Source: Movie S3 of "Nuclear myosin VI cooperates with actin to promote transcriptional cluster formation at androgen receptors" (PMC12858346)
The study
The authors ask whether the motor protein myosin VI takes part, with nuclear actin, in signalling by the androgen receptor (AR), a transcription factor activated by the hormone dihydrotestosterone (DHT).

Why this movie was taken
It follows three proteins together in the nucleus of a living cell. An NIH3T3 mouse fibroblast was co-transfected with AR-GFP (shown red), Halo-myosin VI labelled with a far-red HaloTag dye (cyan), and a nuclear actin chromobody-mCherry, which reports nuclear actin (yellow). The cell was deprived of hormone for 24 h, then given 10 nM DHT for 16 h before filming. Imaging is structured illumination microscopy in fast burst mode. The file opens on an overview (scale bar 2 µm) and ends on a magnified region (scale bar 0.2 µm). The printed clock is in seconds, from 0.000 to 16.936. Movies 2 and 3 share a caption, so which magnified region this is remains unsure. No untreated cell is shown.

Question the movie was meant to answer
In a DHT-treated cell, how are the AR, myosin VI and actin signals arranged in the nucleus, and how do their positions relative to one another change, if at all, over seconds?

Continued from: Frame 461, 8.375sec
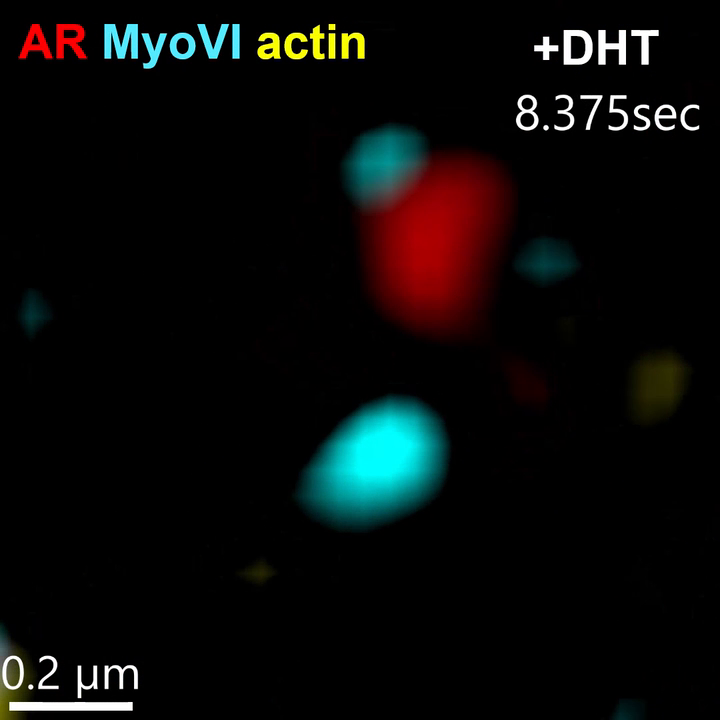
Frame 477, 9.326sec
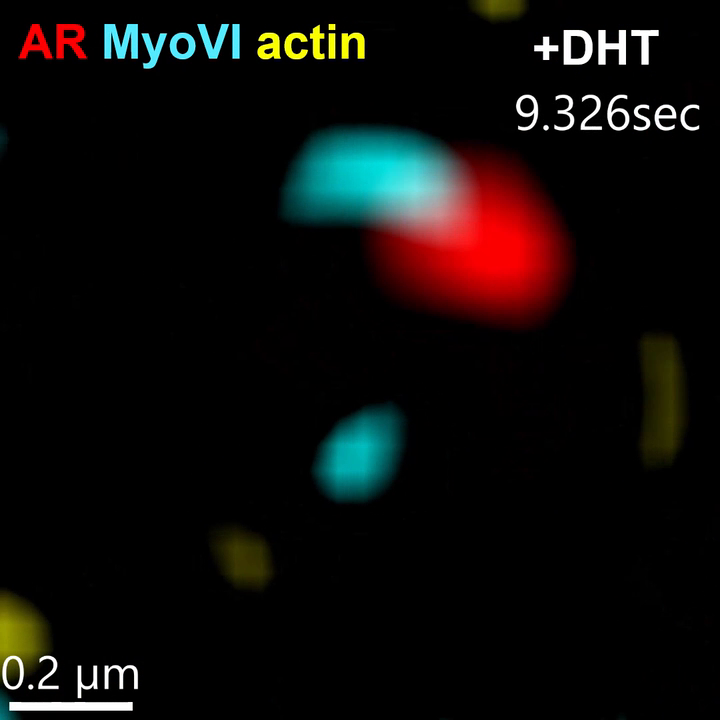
Myosin VI builds up on the receptor's flank and then spreads into it, while AR strengthens on the opposite side. The docked patch first brightens at AR's rim, then lengthens outward by 8.95 s; by 9.33 s it is about 0.23 µm long and overlaps AR more deeply. Growth away from AR as well as into it suggests capture from the nucleoplasm more than a motor pulling receptor. Meanwhile the detached myosin VI patch dims and shrinks, without visible transfer, so persistence without detectable partners does not mean stability.

On AR's other side, nearby actin extends as a curved strand by 8.76 s and its thin end touches AR's corner at 8.95 s, beside a fading myosin VI spot. That link is gone by 9.14 s, leaving a separate rod about 0.13 µm long, so the actin I called separate did briefly reach AR. AR then brightens toward that side, perhaps by recruitment after the contact, though chance or movement in depth could explain this.

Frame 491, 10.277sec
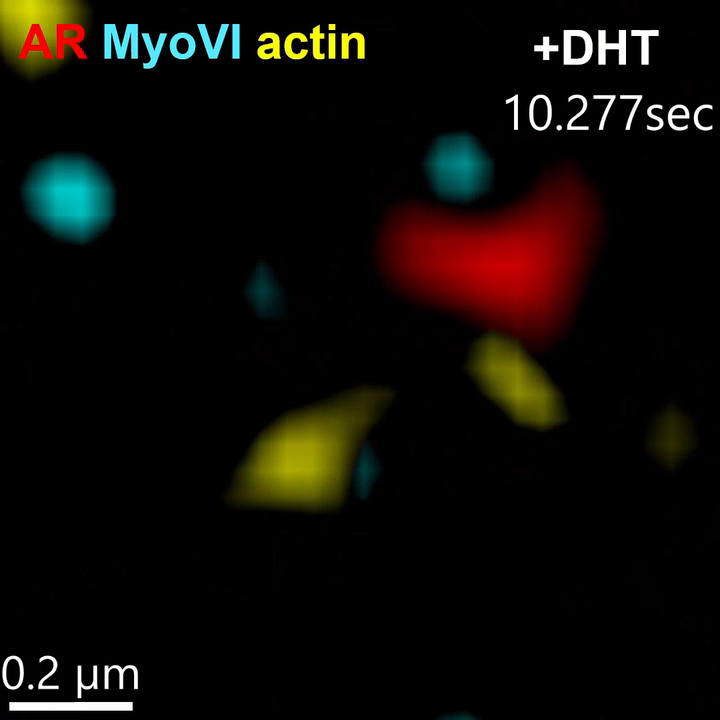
Myosin VI leaves the receptor first, and AR then builds up and extends toward newly gathering actin, again showing that AR can concentrate with little motor present. The docked myosin VI patch holds until 9.5 s, then collapses to a small spot by 9.7 s, probably by release. Faint actin specks appear at AR's opposite corner; AR lengthens that way and peaks at 9.9–10.1 s, while actin becomes a short rod there. By 10.28 s AR has lost about 40% of its signal, including its myosin-facing side, leaving the motor spot beside a notch, yet its corner still meets the rod, which is now at its brightest. Actin contact may mark that corner, but it does not prevent receptor loss.

The detached myosin VI patch, which I had seen fading, rebounds at 9.7 s as the docked patch shrinks, though no transfer is seen. Actin gathers against it by 9.9 s and outlasts it when the motor almost vanishes by 10.28 s. Such opposite changes argue against uniform focal drift, but not against local movement in depth.

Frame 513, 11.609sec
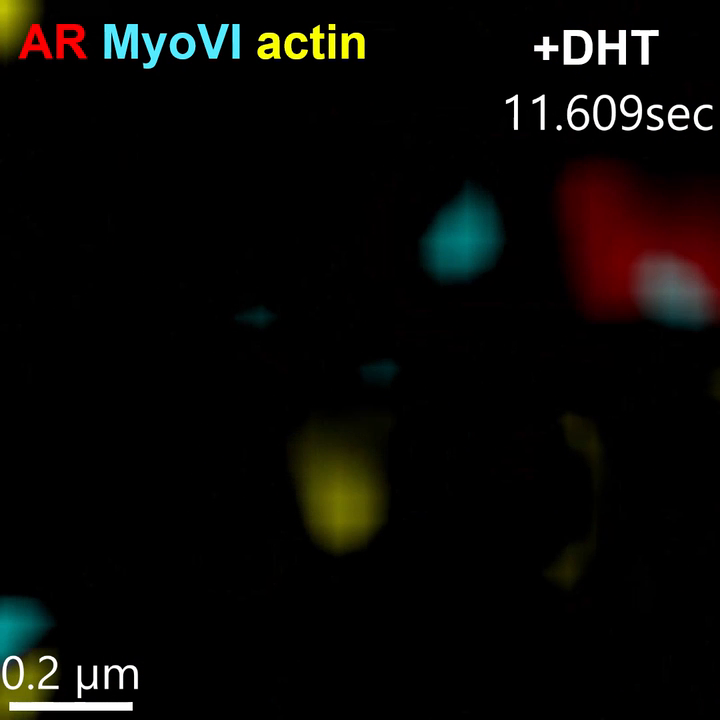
The receptor nearly empties its old site and builds up again about 0.2 µm away, so this AR focus is not one fixed body. AR was already fading before the actin rod beside it thinned at 10.5 s, and it keeps falling as the rod goes, so the order does not show actin retaining receptor. By 11.2 s only a narrow remnant is left, with about a tenth of the peak AR signal, and small, lengthening myosin VI occupies the side AR has left. By 11.6 s AR is growing outward with no actin on it, and a new myosin VI patch overlaps its outer part. This is probably fresh recruitment at a nearby chromatin site, though an adjacent receptor cluster moving into focus could look the same.

Myosin VI also meets the detached actin body: a patch about 0.18 µm long touches its tip at 10.5–10.7 s as actin brightens, shrinks by 10.85 s, and another appears briefly at 11.4 s. This suggests repeated capture, not travel. Several distant signals also dim around 10.85 s, so movement in depth may contribute.

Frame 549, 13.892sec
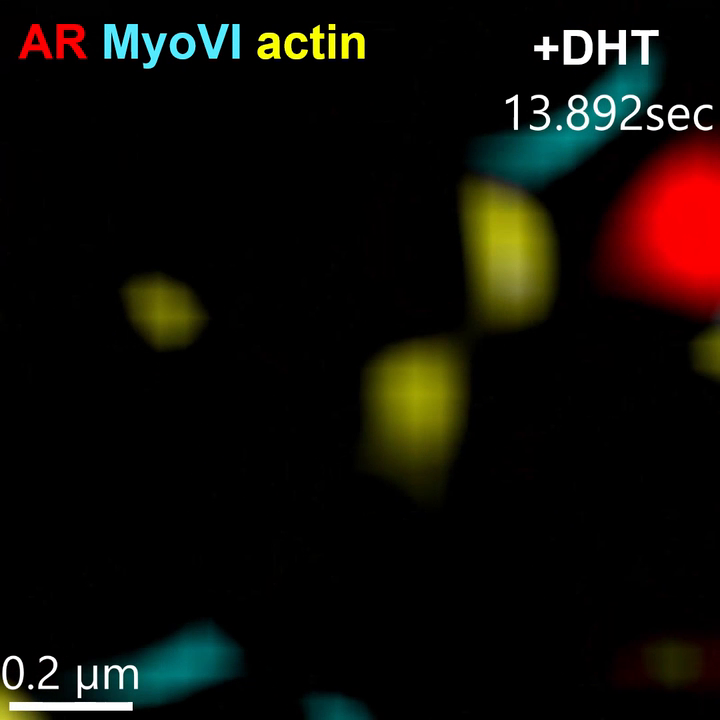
The receptor refills its new site after the visible myosin VI leaves it, so motor spread through AR is not needed for concentration. The overlapping motor is nearly gone by 12.0 s; AR then fills into a rounded, bright body by 12.75 s and holds or strengthens to 13.9 s, probably by recruitment at a chromatin site. It still carries less total signal than at about 4.2 s. Part of AR is cropped here, but the overview of the same seconds shows its hidden side: no sizeable myosin VI there, and an actin body a narrow gap away at 12.0–13.7 s.

Myosin VI and actin instead build up together on AR's near side. The nearby motor patch shrinks by 12.4 s as actin specks appear. At 13.1 s a new myosin VI rod meets an actin speck; by 13.9 s the rod has lengthened and the actin is about 0.17 µm long, almost touching a second body formed from weaker strands. Motor contact may stabilise or cluster actin, though shared capture is possible. Distant actin dims meanwhile, arguing against uniform focal drift.

A weaker neighbouring AR focus trades contacts: actin and a myosin VI trace at 13.1 s, mainly myosin VI at 13.5 s, then actin overlap, so partner exchange is not confined to one site.

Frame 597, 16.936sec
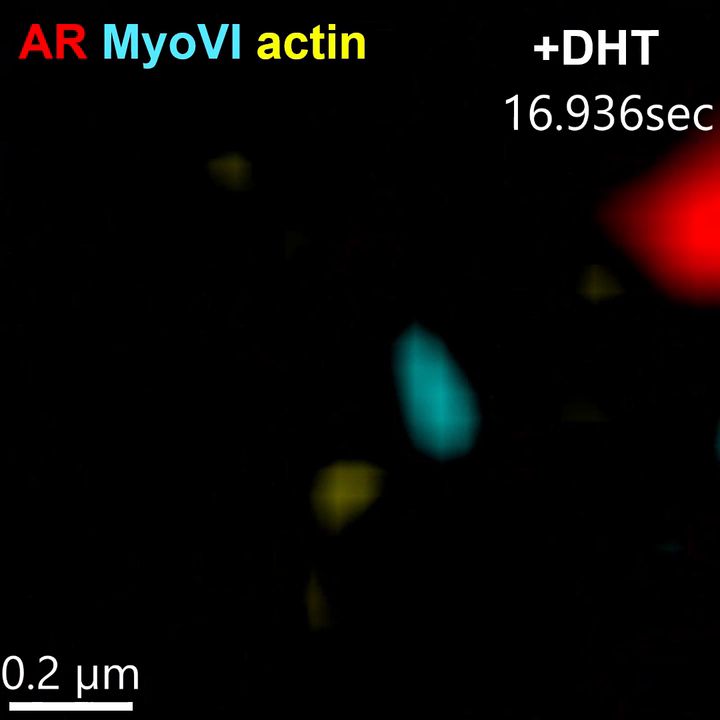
Two actin bodies join end to end while myosin VI gathers on them, and the motor then moves its main contact to the receptor and leaves it. By 14.3 s the actin forms one strand about 0.36 µm long, with a growing myosin VI patch against it, and at 14.5 s a two-lobed motor assembly overlaps the strand's AR-facing end. Most of the motor has gone by 14.7–14.8 s, and the strand shrinks to two remnants and is lost there by 15.0 s. That order fits motor contact stabilising actin, but the part away from the motor shrinks too, so movement in depth may contribute.

Myosin VI left at the old actin end then brightens into a rod about 0.2 µm long that overlaps AR's edge at 15.2–15.4 s and compacts by 16.0 s. AR had begun dimming by 14.5 s, before docking, continues to about half its 14.3 s signal by 16.2 s, and recovers slightly by 16.8 s after the motor has gone. This gives no sign that docking gathered receptor here. A motor patch that appears by 16.2 s, about 0.3 µm from AR near an actin spot, is probably a separate capture. AR stays near one place in these last seconds, but earlier it moved, so this site shows brief, shifting contacts around a relocating AR focus rather than a stable three-protein complex.

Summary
In this hormone-treated fibroblast, AR gathers at discrete nuclear foci while myosin VI and actin form smaller, more changeable assemblies. In the overview about half of AR foci are still in place after 2 s and a quarter after 10 s, while only about a quarter of myosin VI puncta and a sixth of actin puncta remain after 2 s. An actin body formed by about 3 s, frayed near 6.6 s and persisted to the end, mostly away from AR.

The close-up replays the same seconds at one lower AR focus, so it is not independent evidence. Actin gathers, myosin VI leaves by 1.15 s and AR rises by 1.5 s; the motor returns (2.3 s), spans AR without visible actin (5.3 s), lets go by 7.4 s, docks again and collapses by 9.7 s. AR shifts by about 0.18 µm at 7.4–8.4 s, nearly empties at 11.2 s, and refills about 0.2 µm away by 12.75 s, where it remains to 16.9 s. This probably reflects exchange between nearby chromatin sites, not transport of a fixed complex. (Lengths take the printed bars as rounded, about 2.5 µm in the overview and 0.15 µm in the close-up, as the enlargement requires.)

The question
The movie answers much of it. About a third of AR foci have myosin VI within roughly 0.13 µm, against about 9% expected by chance; for AR and actin it is about 9% against 6%. Pairing AR with myosin VI from about 8 s away still gives about 20%, so part of the association is a lasting shared neighbourhood and part is tied to the moment. Relative positions change within tenths of a second to seconds: myosin VI spans AR at 5.331 s, overlaps one flank at 9.326 s, and lies about 0.3 µm away at 16.936 s. Three-way contact is brief (about 7.8 s).

Proximity does not prove binding. Movement in depth could create some changes, and burst reconstruction reuses raw images without improving super-resolved timing (PMC7901338), so the order of events one or two frames apart is uncertain. One cell with no untreated control cannot show that DHT causes the arrangement or that contacts affect transcription.

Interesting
In the close-up AR sometimes strengthens after myosin VI leaves (9.7–10.1, 12–13.9 s), but that is not the rule. Across 55 AR sites in the overview, AR and myosin VI rise and fall together weakly (mean correlation about 0.25; near zero for shuffled sites), and AR is about a quarter brighter when the motor is present. No consistent rise follows arrival and no fall follows departure. Shared recruitment to the same chromatin site fits better than the motor driving receptor in or out, though shared movement in depth could contribute. Confidence is moderate for the pairing, low for cause. AR residence times after acute myosin VI inhibition would test it.

AR meets myosin VI well above chance but actin barely so. Myosin VI may reach AR through its cargo-binding tail, as shown for the oestrogen receptor (PMC5707354), rather than along visible filaments. Confidence is low, because the probe may miss short actin. Cargo-binding and motor-domain mutants, imaged volumetrically with a second actin probe, would test this.

The overview's actin body stays beside a probably nucleolar territory, with myosin VI at its flank or ends. It may be a local actin-organising site. Confidence is moderate for persistence, low for function; the chromobody might stabilise it. A nucleolar marker, endogenous tagging and polymerisation inhibitors would help.

